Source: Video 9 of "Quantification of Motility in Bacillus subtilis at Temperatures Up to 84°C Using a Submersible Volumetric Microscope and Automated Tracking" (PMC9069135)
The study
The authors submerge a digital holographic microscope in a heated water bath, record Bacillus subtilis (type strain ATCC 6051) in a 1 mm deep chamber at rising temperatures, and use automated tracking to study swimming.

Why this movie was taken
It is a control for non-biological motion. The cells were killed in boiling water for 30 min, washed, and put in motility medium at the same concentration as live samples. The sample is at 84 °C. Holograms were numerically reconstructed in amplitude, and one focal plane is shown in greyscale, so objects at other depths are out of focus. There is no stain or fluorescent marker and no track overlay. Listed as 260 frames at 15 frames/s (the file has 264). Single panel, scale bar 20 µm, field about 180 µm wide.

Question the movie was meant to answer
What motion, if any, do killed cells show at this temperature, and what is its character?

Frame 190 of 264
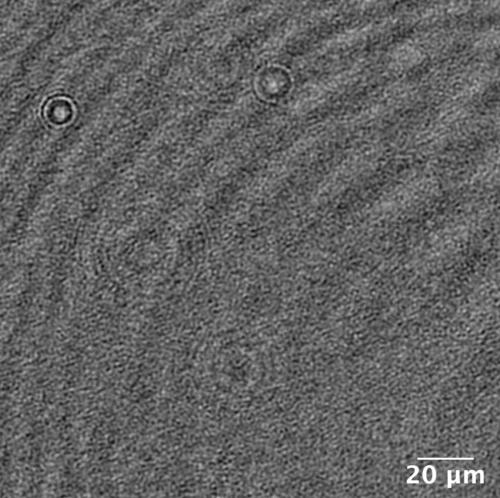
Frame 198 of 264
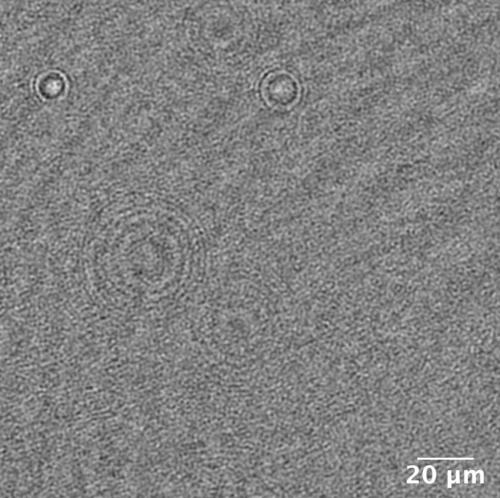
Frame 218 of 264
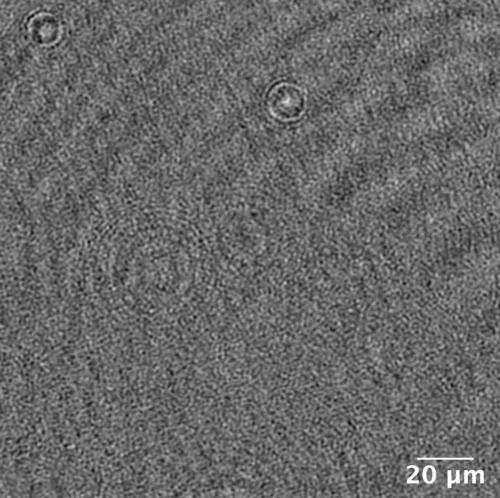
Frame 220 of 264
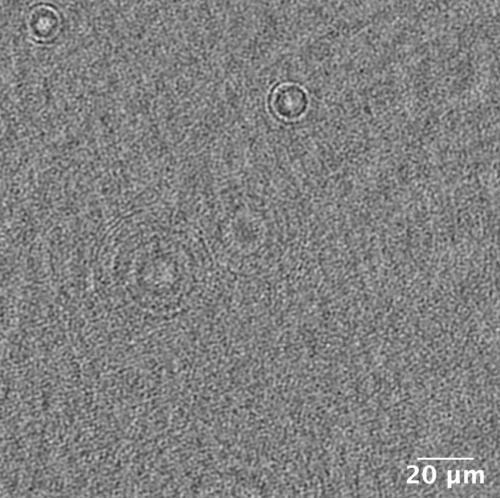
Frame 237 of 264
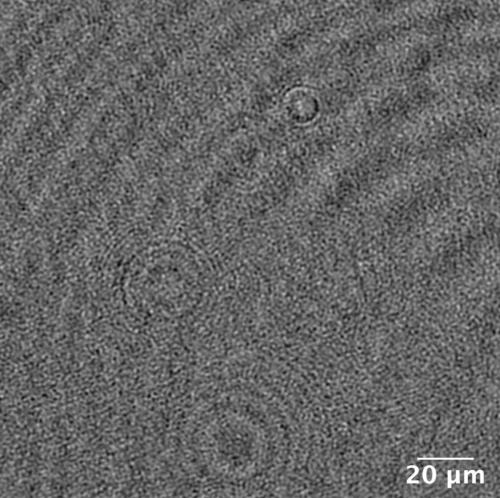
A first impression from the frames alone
A contrary-moving body appears to sit at nearly the same depth as bodies carried the opposite way, which depth shear alone does not explain. Around frames 196 to 220 the second compact body and the smaller contrary scatterer look almost alike: one strong ring each, about 12 to 15 µm across, with similar centres. Yet one moves at about 16 µm/s with the stream and the other at about 4 µm/s against it. Near frames 181 to 188 the third stream body also passes close beside the scatterer at about 24 µm/s. If ring size tracks defocus, the scatterer lies within or just beyond the depths occupied by the stream, whichever side of focus it is on. Slow viscous flow in a 1 mm chamber should vary smoothly over hundreds of micrometres, so a reversal across so short a distance is hard to explain. This weakens the notes' reading of simple return flow. Possible alternatives are a different scatterer size that makes ring width misleading, a steep local shear, a body moving relative to the fluid, or a particle in another liquid layer such as a separate reference channel, if the instrument has one. The last two are guesses.

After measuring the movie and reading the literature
Backward-drifting specks may lie in another light path
In one movie of heat-killed bacteria at 84 °C, two specks drift against five measured others at apparent depths where they should be carried along, and both show the same optical distortion, which suggests, without proving, that they are imaged through a different light path and are not moving backwards among the cells.

The decisive tests, refocusing raw holograms and recording with a clean reference channel, could not be run. What follows rests on 2 contrary and 5 stream bodies in one recording.

Boiled bacteria cannot swim, so each body in this 84 °C control should be carried by liquid. Five tracked bodies run up the image at 16-25 µm/s; two ringed ones, E (small) and D (large), drift the other way at 3-4 µm/s. The first reader noted that E resembles stream body B and argued that depth shear alone fails.

The motion is confirmed: at frames 196-220 B moves at -15.7 and E at +2.9 µm/s. Equal depth is not. Ring fits put B near 44 and E at 56-64 µm; C passes within 19 µm only in projection. The gap is 14-20 µm if E is denser than the liquid; if it is a low-index particle, E fits equally well at -64 to -72 µm, still amid the stream. Stream speed changes gently from -262 to +44 µm, and extrapolates to about -15 µm/s at E. The close-depth puzzle did not repeat in Video 8, the one other movie where depth was measured: its opposite movers sit hundreds of µm away.

The rings give a possible reason. In 5 of 6 windows from four stream bodies, a simple weak-phase particle suffices. Both contrary bodies, in 6 of 6 windows, need the same added spherical-type aberration, 8-10 rad, despite different apparent depths. None of 20 larger-sphere simulations imitated it. Against this, B in frames 80-110 prefers 6 rad, body I is uninformative, and one ordinary Video 8 body also prefers a large term of opposite sign, so shape can mimic aberration.

What is seen is a shared misfit and a shared slow velocity. What is untested is the cause. The instrument has a second fluid-filled path, the reference channel, where a particle would drift independently and show a depth with no meaning in the sample. I put this at about 50%; steep real counterflow about 28%; a different particle type about 17%. The paper already reports 'multiple drift planes', without depths.

If right, this is an artefact with a practical edge, because the paper used counter-drift motion to select motile cells when drift was strong. No live track was shown to be affected.

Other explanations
1. Real steep counterflow inside the sample chamber (about 28%). For: the paper reports multiple drift planes; B slows from -19.5 to -15.7 µm/s as it moves from about +18 to +44 µm; Video 8 is ordered by signed depth. Against: about 18 µm/s over 14-20 µm; no intermediate speeds among 7 bodies; does not explain the shared aberration. Walls and lateral gradients are not excluded.
2. D and E are another kind of particle, so ring width misleads (about 17%; can combine with 1). For: they look unlike stream bodies; large objects bias depth by tens of µm; body b in Video 8 shows shape can mimic aberration. Against: 0 of 20 sphere settings did, but only smooth phase spheres of radius 1.6-5 µm were tried, not rods, shells or clumps.
3. Dead cells moving through the fluid (<2%). Boiled 30 min; E goes about 49 µm steadily in 13.5 s; residual 1 s MSD 0.8-2.1 µm2 per axis looks Brownian.
4. Twin image or reflection of stream bodies (<3%). Would mirror about 20 µm/s, not 4 (inference).

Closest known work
Nearest: PMC9069135, the source (opened). Same movie, already reports multiple drift planes and bulk flow. Left as new: apparent depths, the 14-20 µm gap, and the shared aberration of 2 of 2 contrary bodies.
PMC4728210 (opened at passages): same twin-beam design with a fluid-only reference channel; passages read do not discuss particles in it.
PMC8401815 (opened at passages): 1 mm chamber with a reference channel, uniform drift removed; passages read do not discuss two flows or reference particles.
Not opened, search results only: PMC5610429, PMC4874365, PMC11902266, PMC12525663, PMC9300656. Seven searches of titles and abstracts found no match; reference-arm contamination may well be known to practitioners.

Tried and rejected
Duplicate or spliced frames: none. Larger phase spheres to explain D and E: best R2 0.78-0.85; 0 of 20 simulations imitate the signature. Dense particles at negative depth: poor. Low-index particles at negative depth: fit as well as dense ones at positive depth, so sign is undetermined. Constant phase offset: R2 0.84-0.91, worse than quartic. Video 10 projection as a focus test: spoiled by track overlays. Video 8 aberration: of 8 bodies fitted, d, e, j need c -1 to -3; a (c = -4) gains 0.008; b wants -14; f and g are degenerate; c changed fitted depth between checks. Conjugate free-space propagation as source of the aberration: none expected on paper.

